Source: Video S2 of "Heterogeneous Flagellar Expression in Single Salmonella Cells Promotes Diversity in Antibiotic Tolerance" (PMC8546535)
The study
The authors use fluorescent promoter reporters in single cells of Salmonella enterica serovar Typhimurium to ask how cell-to-cell differences in expression of flagellar and SPI-1 virulence genes relate to the response to antibiotics.

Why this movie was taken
It follows individual wild-type cells (ATCC 14028s) after a brief antibiotic exposure. Cells were grown in LB Miller at 37°C for 5 h to early stationary phase, treated with ciprofloxacin (0.1 µg/ml, 7 times the MIC) for 15 min, spun down, resuspended in LB and placed on an LB agarose pad. In the related figure the cells carry a plasmid with mCherry (constitutive), YFP (prgH promoter, SPI-1) and eCFP (fliC promoter, flagellin), with fluorescence imaged at the initial time point. The first and last frames of this movie are a single greyscale phase-contrast view in which bacteria are dark, with no reporter colours. Methods give a 60× lens, room temperature and 20-min intervals. Printed clock 0:00 to 6:00, read as h:min. Scale bar 5 µm.

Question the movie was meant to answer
What does each individual cell do over the hours after a short ciprofloxacin treatment, and how do cells compare with one another?

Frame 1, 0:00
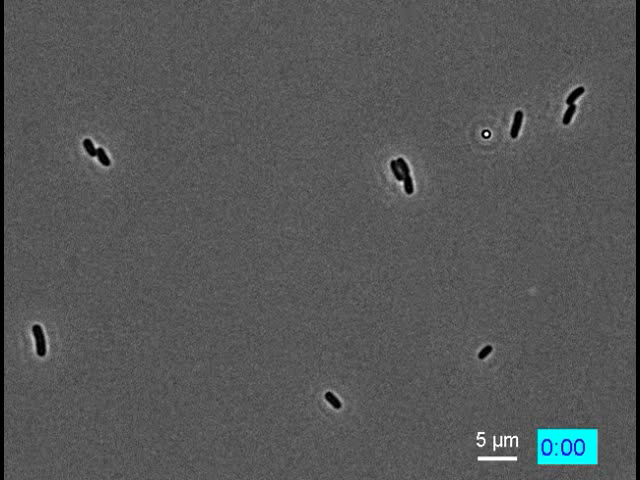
These are single *Salmonella* Typhimurium cells newly returned to fresh LB, where each must repair its DNA before it can found a lineage. Ciprofloxacin traps DNA gyrase and topoisomerase IV on cut DNA, and those complexes can become double-strand breaks, especially where replication or transcription runs into them. In enteric bacteria generally, RecBCD processes breaks and RecA assembles on the resulting single-stranded DNA, triggering LexA self-cleavage and the SOS response. SOS-induced SulA then blocks FtsZ, so cells can elongate without dividing while repair proceeds. A cell may therefore recover and divide, filament, stay arrested or lyse.

The cells are genetically identical but entered early stationary phase with different flagellar and SPI-1 expression, and probably different growth and replication states. Following each one asks whether such differences accompany different fates; this phase-contrast view shows fate, not promoter activity.

At 0:00 I count about eleven cells, all compact, dense rods roughly 2 to 4 µm long, with no filaments or lysed ghosts. That is typical of early stationary phase, and 15 minutes of drug has left no visible mark on shape. The end-to-end pair in the close-up, pinched at the junction, is probably two sisters just divided or finishing division. Intact outlines do not establish viability: broken chromosomes would be invisible here.

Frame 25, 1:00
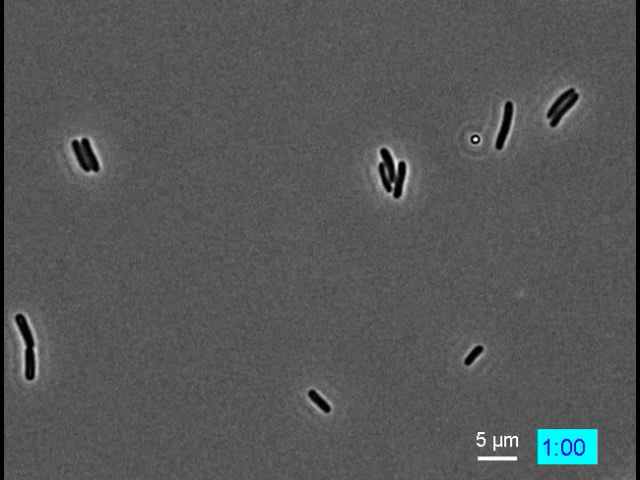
All eleven cells have resumed growth within an hour, so the membrane, wall-building machinery and metabolism survived the drug even where DNA may be damaged. They differ in pace: the two small solitary rods lengthen by roughly 40%, from about 2.1 to 3.0 µm and 2.6 to 3.6 µm, while the longest founder doubles from about 4 to 8.5 µm.

That founder alone constricts at midcell, between 0:40 and 1:00, and now forms two sisters of similar length, divided or nearly so. It probably began late in its cycle, with replicated chromosomes, so this shows a working divisome but not completed repair. The solitary rod beside the round particle, across the field from that founder, reaches about 6 µm without a visible pinch; SulA could be delaying division there, but the cell may simply not be due yet.

The end-to-end pairs have slid side by side as they lengthen, confirming that those sisters had already separated. No cell has lysed.

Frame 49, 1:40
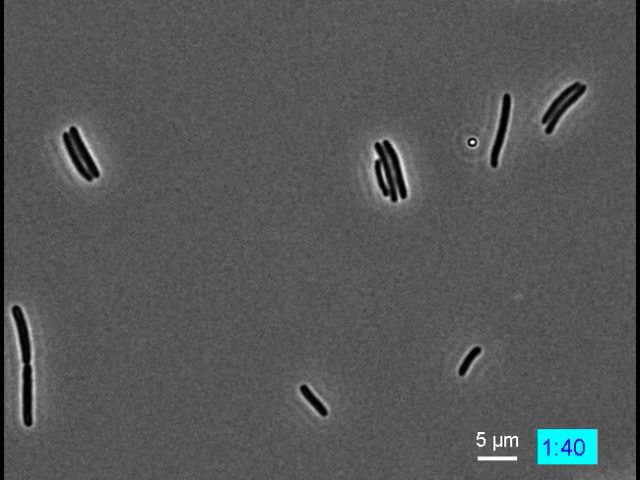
Growth has now uncoupled from division in most cells: they keep adding cell wall along their length, but no new constriction is clear. Paired cells lengthen from about 4.5-5 to 7-8 µm, and the solitary rod beside the particle from about 6 to 9.5 µm. Such lengths exceed what LB-grown *Salmonella* usually reach before dividing, so this looks like early filamentation and weakens the idea that the rod was simply not due. SulA blocking FtsZ is the likely brake, possibly aided by chromosomes that cannot segregate, but no SOS reporter is shown.

The early-dividing founder has not escaped: its two daughters, still end to end, each grow from about 4.5 to 7.5-8 µm without pinching again. That first division probably used a divisome already committed before the brake took hold.

Pace still differs. The two small solitary rods reach only about 4.3 and 4.8 µm, and one member of the trio lags at 5 µm beside neighbours near 8 µm. Slower exit from stationary phase or heavier damage could explain this. No cell has lysed.

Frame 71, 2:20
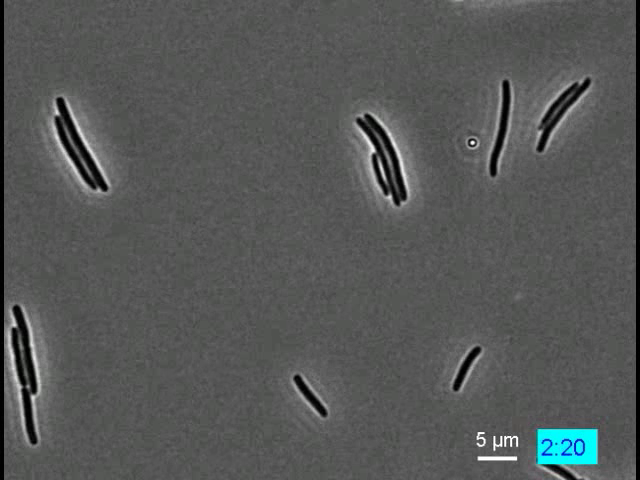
The brake on division is not equally firm in every cell. One of the early-dividing founder's daughters, about 11 µm long at 2:00, has split into two cells of about 7.5 µm by 2:20, one lying alongside its undivided aunt, now about 11 µm. I wrote that this family had not escaped; one branch has at least partly regained FtsZ-ring function. That fits falling SulA and separable chromosomes, though each product is still long, so recovery may be incomplete.

Elsewhere filaments extend without clear constriction: the left pair reaches about 11 and 14 µm, the two long trio cells and the rod beside the particle about 12-13 µm. Close kin also diverge. In the right-hand pair one cell grows from about 8 to 12 µm while its sister gains little; the short trio member also lags. Unequal breaks or repair could explain this. The small solitary rods, now about 6.5 µm, keep growing, so they look delayed rather than arrested. No cell has lysed.

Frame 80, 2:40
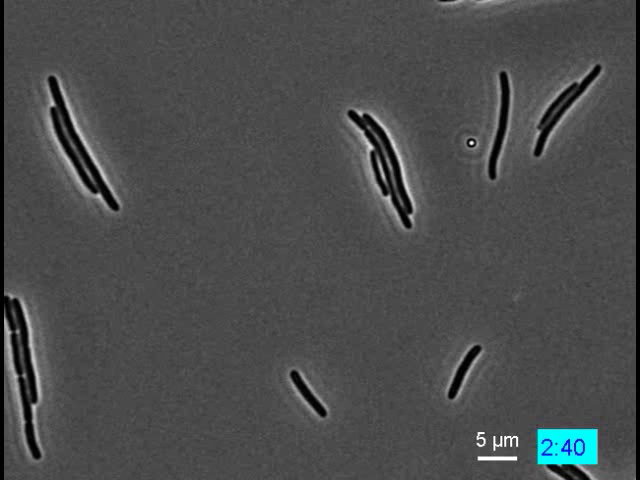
Division has resumed strongly in one branch of the early-dividing founder's family. Both roughly 7.5 µm daughters have pinched again, giving an end-to-end file of four cells about 4.5 to 6 µm long, near normal dividing size. My doubt that this branch had recovered now looks weaker. Two rounds of division in 40 minutes suggest that an overlong cell with several separable chromosomes is working off a backlog of division sites as SulA falls, although phase contrast shows neither. Their undivided aunt reaches about 13 µm without a clear pinch, so the brake still differs between sisters.

A second family now follows: one long trio member, grown to about 18 µm, has a sharp pinch about 3 µm from one pole. Its long neighbour reaches 14 µm unpinched, as do the left pair at about 13 and 20 µm, so blocked division has not limited envelope growth.

In the right-hand pair one cell reaches 14 µm while its sister stays near 7.5 µm, probably stalled by heavier damage. The small solitary rods start to part: one gains about a quarter of its length, to roughly 8 µm, faster in proportion than the particle filament, while the other slows at about 7.3 µm. None has lysed.

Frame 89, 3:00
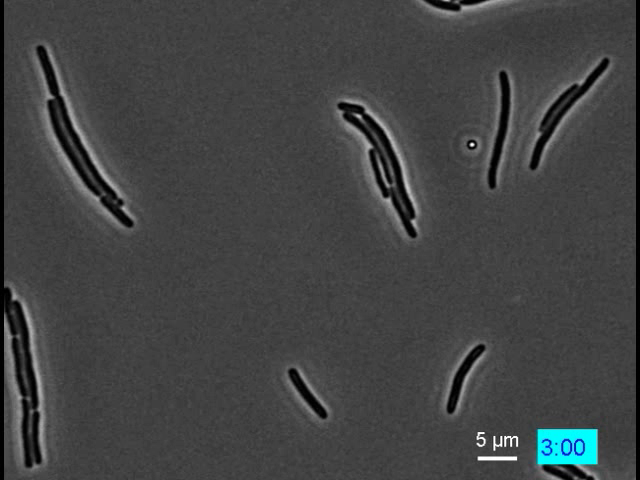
Division has now spread beyond the first family, so the first branch to recover was early rather than exceptional. The trio member already pinched near one pole has split into three, of about 3, 10 and 6.5 µm. In the left pair, the roughly 20 µm filament has released a cell of about 6.5 µm from one end. A second cell of about 5 µm now sits at the other end, most likely cut from the same filament, though which sibling made it is uncertain. Cutting near the ends and leaving a long middle suggests that FtsZ rings reform where a chromosome has cleared the site, probably as SulA falls. A small round body beside the left pair's new end cell could be a DNA-free minicell, from a misplaced septum. Two further families are also growing in across the field's edges, so survivors are not limited to the eleven founders.

The cell by the particle (about 15 µm) and the long right-hand cell (about 17 µm) still filament without clear division. The right-hand cell's sister has barely grown, and the short trio member creeps by about half a micrometre to 6.3 µm. The small solitary rods diverge further: one reaches about 10 µm, the other gains only about 0.5 µm. None has lysed.

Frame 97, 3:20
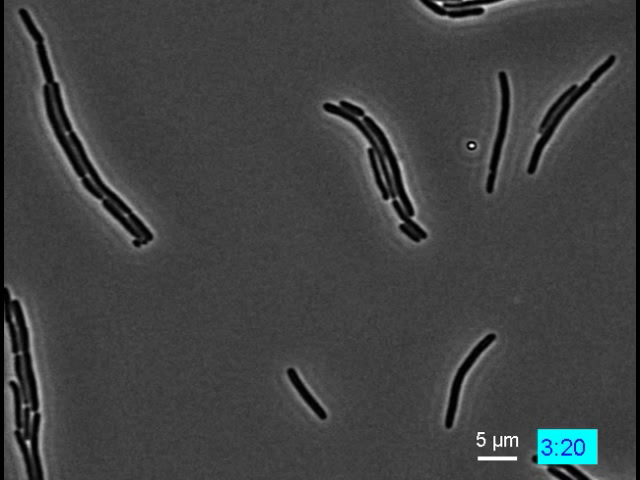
Filaments are now being cut up in quick succession, and division has reached families that had held out. In the left pair, the released end cell has grown from about 6.5 to 9.5 µm and split evenly, while its filamentous kin now form a double file of about six cells, from roughly 3.5 to 13 µm. The round body beside them has stayed tiny, which supports a DNA-free minicell. The trio's one dividing member now has a cluster of three cells of about 3 µm at one end, while its long neighbour has stopped at about 14 µm without dividing.

The long right-hand cell now pinches about 4 µm from one pole and the cell by the particle nearer its pole, so FtsZ probably regains function first near the ends, where separable chromosomes may leave room. Not every end cell benefits: the 3 µm cell the trio member shed first has not lengthened, while the body it left grows on.

Renewed division is not required for growth: the larger solitary rod reaches about 14 µm undivided. The smaller rod and the short trio member gain only about 0.2-0.4 µm and the right-hand sister hardly lengthens, suggesting stalling, though not necessarily death. None has lysed.

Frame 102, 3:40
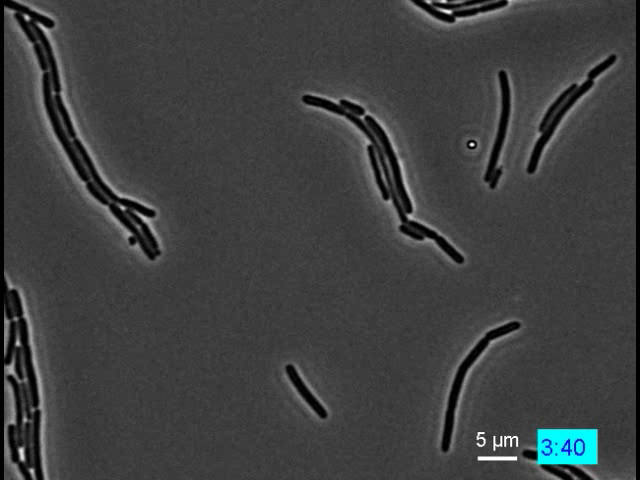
Growth and division now separate in a new way: some filaments still complete divisions when they have slowed or nearly stopped lengthening. The long right-hand cell has separated a 4 µm end cell, and its body stays near 14 µm. The filament by the particle has released a cell of about 2.5 µm, now lying beside its old pole; its body, about 14.5 µm, has gained only about 1 µm. Division here is therefore not proof of full recovery. Broken chromosomes left in the middle could be slowing growth while DNA-clear ends let FtsZ close a septum. The smallest product may lack a complete chromosome.

The larger solitary rod does the opposite, growing from about 14 to 20 µm while pinching 4-5 µm from both ends, which strengthens the ends-first pattern. In the trio's family, a small end cell at one end grows to over 4 µm, but the 3 µm cell shed first at the other end has still not grown, and a long sibling stays near 13.5 µm.

The smaller solitary rod and the short trio member creep on by about 0.4 µm each, to roughly 8 and 7 µm, so they are nearly but not wholly arrested. The right-hand sister stays at about 7.5 µm. None has lysed.

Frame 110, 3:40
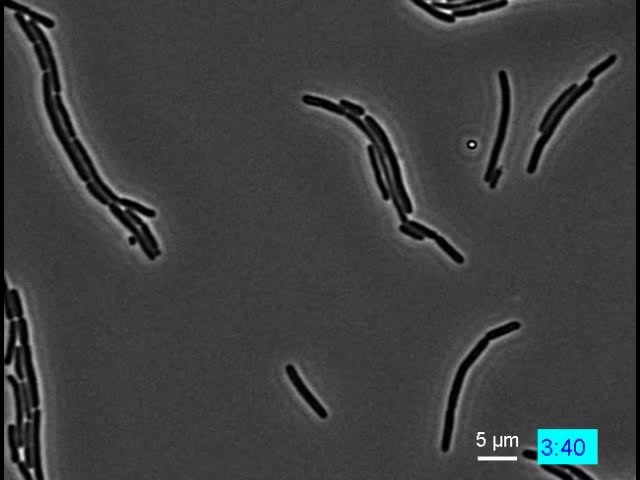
No biological time passes here: the clock stays at 3:40 and every cell keeps the same length, position and constrictions, so this is the same exposure held on screen. The stillness says nothing about growth or repair. What I inferred for the right-hand sister (about 7.5 µm, arrested) and for the smaller solitary rod (about 8 µm) and short trio member (about 7 µm), both only creeping, rests on the earlier intervals.

What stays open is whether the larger solitary rod, about 20 µm long with a pinch 4-5 µm from each end, completes both septa, and whether the filament by the particle speeds up or stops after shedding its roughly 2.5 µm end cell. It has slowed since its early growth but was still gaining about 1 µm per 20 minutes, so this could be a pause during repair or the approach to lasting arrest. No cell is a lysed ghost.

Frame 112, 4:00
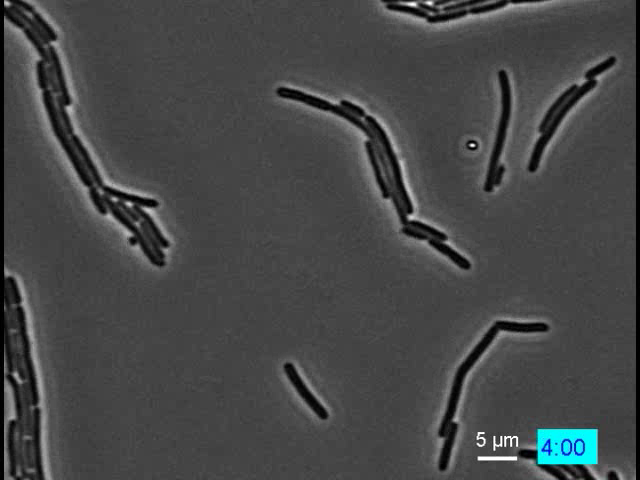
Cells cut from filament ends are now showing whether they can found growing lineages, and they split into two groups. The larger solitary rod completes both septa. Its end cells lengthen from about 4-5 to 6-6.5 µm, and its middle grows from about 10.5 to nearly 16 µm, with a sharp bend that may mark another septum. In the trio's family, growing end cells reach about 6 and 7.5 µm, and a branch cell in the left pair's family goes from roughly 5 to 7 µm. These cells probably inherited intact or repaired chromosomes.

In contrast, the right-hand filament and its 4 µm end cell do not lengthen. The 2.5 µm cell by the particle is also static, and its parent filament gains only a little over 1 µm. The end cell the trio member shed first has stayed at about 3 µm for an hour. Ends-first division therefore does not guarantee a viable cell, even in a family that is multiplying; these products may lack a usable chromosome.

Long members of the trio and left-pair families stay near 13-15 µm while kin beside them grow, so poor local nutrients are an unlikely cause. The smaller solitary rod gains less than 0.5 µm. I see no lysis.

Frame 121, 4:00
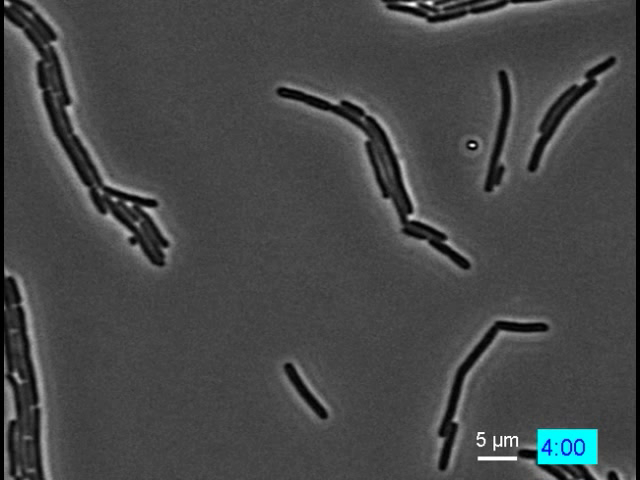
No biological time passes here. The clock stays at 4:00 and every cell keeps its length, position and septa, so this is the same exposure held on screen and it neither supports nor weakens the arrest I inferred for the non-growing cells.

What remains open is whether separated cells can sustain a lineage. The larger solitary rod's two end cells (about 6-6.5 µm) have grown since separating but have not yet divided, so regrowth is established for them and proliferation is not. Its nearly 16 µm middle cell bends sharply about halfway along. A septum there would suggest that replicated chromosomes have cleared that site, but a bend alone could be mechanical buckling. The 2.5 µm cell by the particle and the right-hand filament's 4 µm end cell have been followed for only one 20-minute step since release, too short to separate a pause for repair from loss of a usable chromosome. No lysed ghost is visible.

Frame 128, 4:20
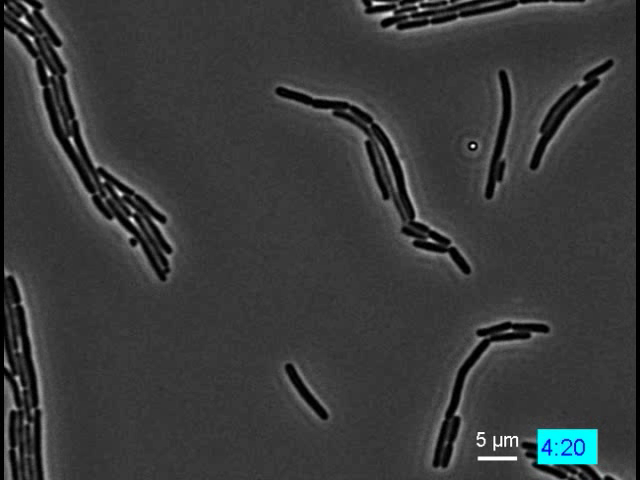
The cells released from filament ends are now proliferating, which settles what was open at 4:00: some have inherited chromosomes good enough to support both growth and division. The larger solitary rod's upper end cell, about 6.5 µm, has become two of about 4-4.5 µm, and the lower one shows a probable pinch. Its nearly 16 µm middle cell has grown and shed a 5-6 µm cell from each end, leaving about 11 µm. The bend lies in what remains, so it did not mark these septa and may be buckling.

End cells in the trio's family, and the branch cell in the left pair's, have also split into daughters of about 4-5.5 µm. Near-normal division sizes suggest SulA has fallen in these lineages.

The long trio sibling (about 13 µm), smaller solitary rod, short trio member, right-hand filament and its end cell stay static, as does the 2.5 µm cell by the particle. That cell's parent filament again gains about 1 µm, so it is slow rather than fully arrested. None has lysed.

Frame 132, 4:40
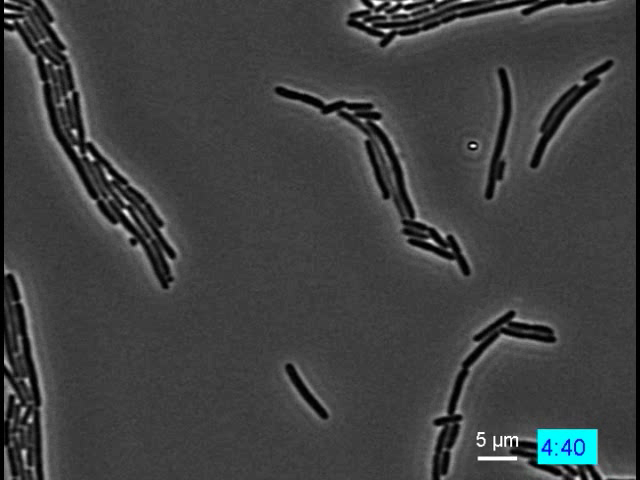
The recovered lineages have moved from carving up filaments to ordinary growth-and-division cycles. The larger solitary rod's roughly 11 µm middle cell splits into two of about 6 µm, with the new boundary at the old bend. I had called that bend probable buckling, but it likely marked a developing septum. That family now numbers about ten: its upper cells lengthen from 4.5-5 to 6-7 µm, and its lower ones divide into pieces of about 3-4 µm. Segregated chromosomes and falling SulA would explain this.

In the trio's family, an end cell of about 4 µm becomes two of roughly 3 µm, and a branch cell in the left pair's family also splits. The left pair's long outer filament gains at most 1 µm, undivided beside multiplying kin.

The smaller solitary rod, long trio sibling, short trio member and right-hand group stay static. The filament by the particle shows no clear gain now, so its slow growth may be stopping; its 2.5 µm product is unchanged after an hour, favouring lasting arrest over a brief pause. None has lysed.

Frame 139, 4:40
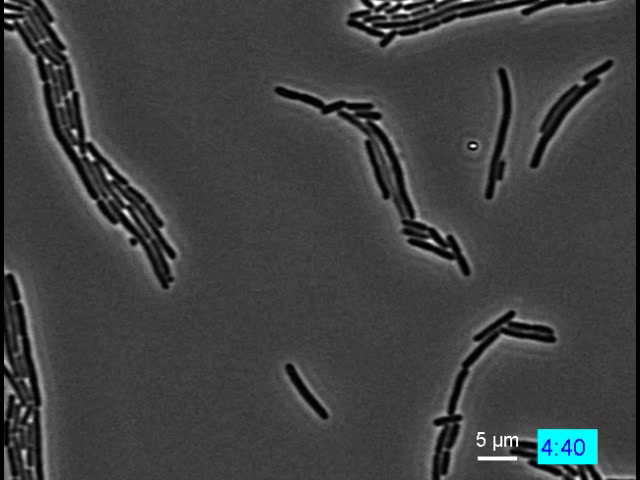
No biological time passes here: the clock stays at 4:40 and every cell keeps its length, position and septa, so this is the same exposure held on screen. It adds nothing for or against the arrest I inferred for the smaller solitary rod (about 8 µm), the short trio member, the long trio sibling or the right-hand group.

What stays open is whether the recovered lineages can repeat their cycle. In the larger solitary rod's family, the two upper cells lying side by side are about 6-7 µm long with slightly uneven outlines near midcell. Those could be early constrictions, which would mean another round of FtsZ-driven division is near, but the indentations are too faint to call. It is also unresolved whether the filament by the particle has stopped growing, since that reading rests on one 20-minute step. The non-growing cells remain dark and intact, so they have not lysed, though this does not show they are alive.

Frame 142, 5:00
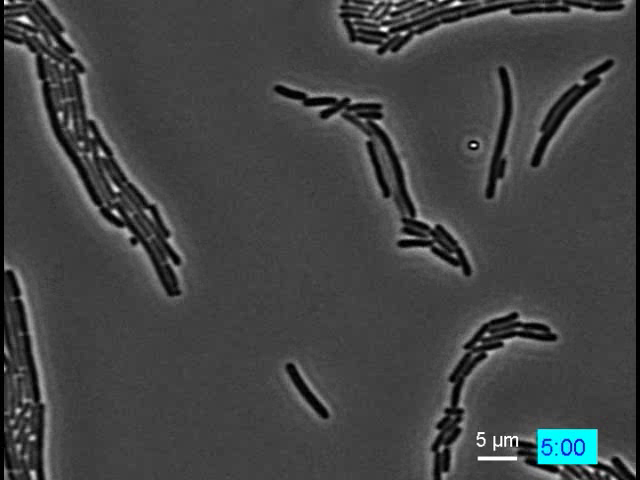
The recovered lineages have now repeated the full cycle, answering what was open at 4:40. In the larger solitary rod's family, the 6-7 µm cells split into daughters of about 3.5-4.5 µm, and roughly ten cells become about fifteen. The faint midcell indentations on the two upper cells were therefore early constrictions. Those cells divided only about 40 minutes after separating, so FtsZ rings are forming once per cycle at midcell rather than clearing a filament's backlog, as expected if chromosomes are intact and SulA is low.

The trio's growing end cells do the same: one of about 6.5 µm becomes two of about 4 µm, and cells at the other end also divide. In the left pair, cells at the far end have divided and slide past the round body, which stays tiny and supports its being a minicell.

The filament by the particle gains nothing for a second interval, strengthening arrest. The smaller solitary rod, long and short trio members and right-hand group remain static but intact, so fate now looks strongly divided, even among kin.

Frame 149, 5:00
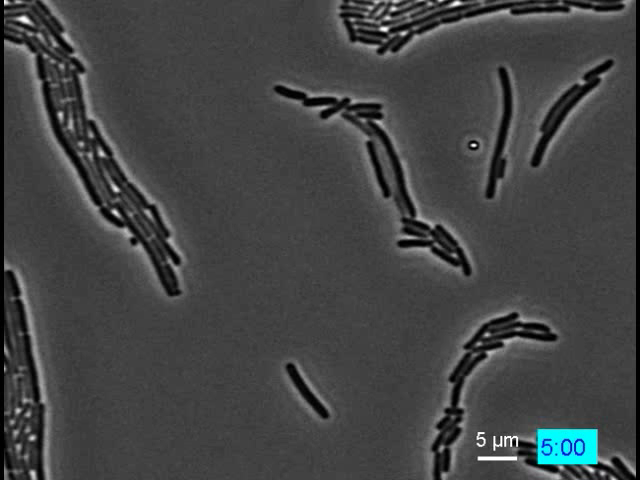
No biological time passes here: the clock stays at 5:00 and every cell keeps its length, position and septa, so this is the same exposure held on screen. It neither strengthens nor weakens the arrest I inferred for the filament by the particle, the smaller solitary rod, the two static trio members or the right-hand group.

What remains open is whether the arrested cells are alive. Most are still dark and smooth-edged, so their envelopes have probably held their dense cytoplasm, but phase contrast cannot separate a living cell with unrepaired chromosomes from one that died without lysing. The small cell released by the particle filament looks paler than its parent, which could mean lost cytoplasmic mass. However, phase halo from a touching neighbour also lightens a cell, and growing cells inside the packed families look pale too, so I would not call it dying on this evidence.

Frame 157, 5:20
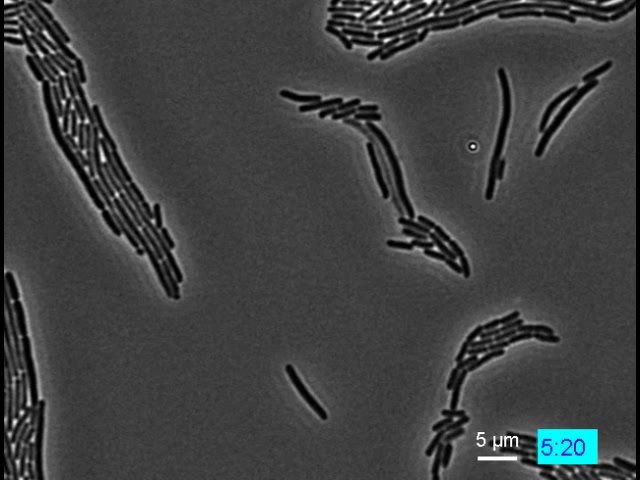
The recovered lineages continue through another growth-and-division interval, while the arrested cells contribute nothing to the population. In the larger solitary rod's family, roughly fifteen cells become more than twenty, and those at the trio's far end rise from about seven to ten. New daughters are about 3-4 µm, so division and growth remain balanced, as expected once chromosomes separate normally and SulA is low. Elongating sisters also slide past one another into staggered files. The left pair's round body stays tiny, still fitting a minicell, and its outer filament gains little beside dividing kin.

The smaller solitary rod, two static trio members and particle filament do not lengthen. The right-hand filament instead shortens, from about 14 to just over 12 µm, and its sister bows away from it. Lost turgor could cause this, but it is one interval and focus has shifted; the particle filament, in the same focus, stays at about 17 µm. Static length therefore need not mean a stable cell. I see no definite lysis.

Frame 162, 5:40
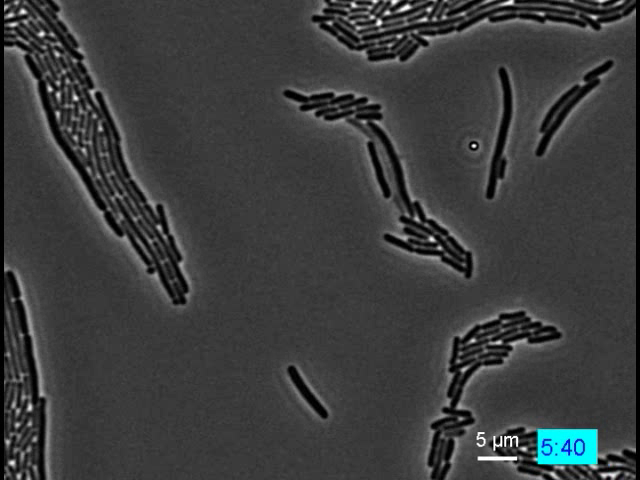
The recovered lineages keep multiplying, and their growth is now strong enough to push arrested kin around. In the left pair's family, cells in the core have divided into tightly packed rods of about 2-3 µm, filling gaps along the outer filament. That filament stays near 17.5 µm, and the 3.5 µm cell at its end does not lengthen. The round body is carried about 2.5 µm past that cell by elongating neighbours without growing, still fitting a minicell.

In the trio's family, the 5 µm leading cell becomes two of about 3 µm, and the larger solitary rod's family approaches thirty. Segregated chromosomes and low SulA would explain this steady cycling.

The right-hand filament stays near 12 µm although its sister has settled back toward it, so the nearly 2 µm it lost by 5:20 has lasted and is not a focus effect. Partial loss of turgor or contents would fit, though nothing here reports either. The smaller solitary rod also slips by about 0.3 µm to near 8.1 µm, while the particle filament holds about 17 µm. The static trio members remain unchanged. I see no definite lysis, though a pale filament beside the long trio sibling could have lost mass or be lightened by halo.

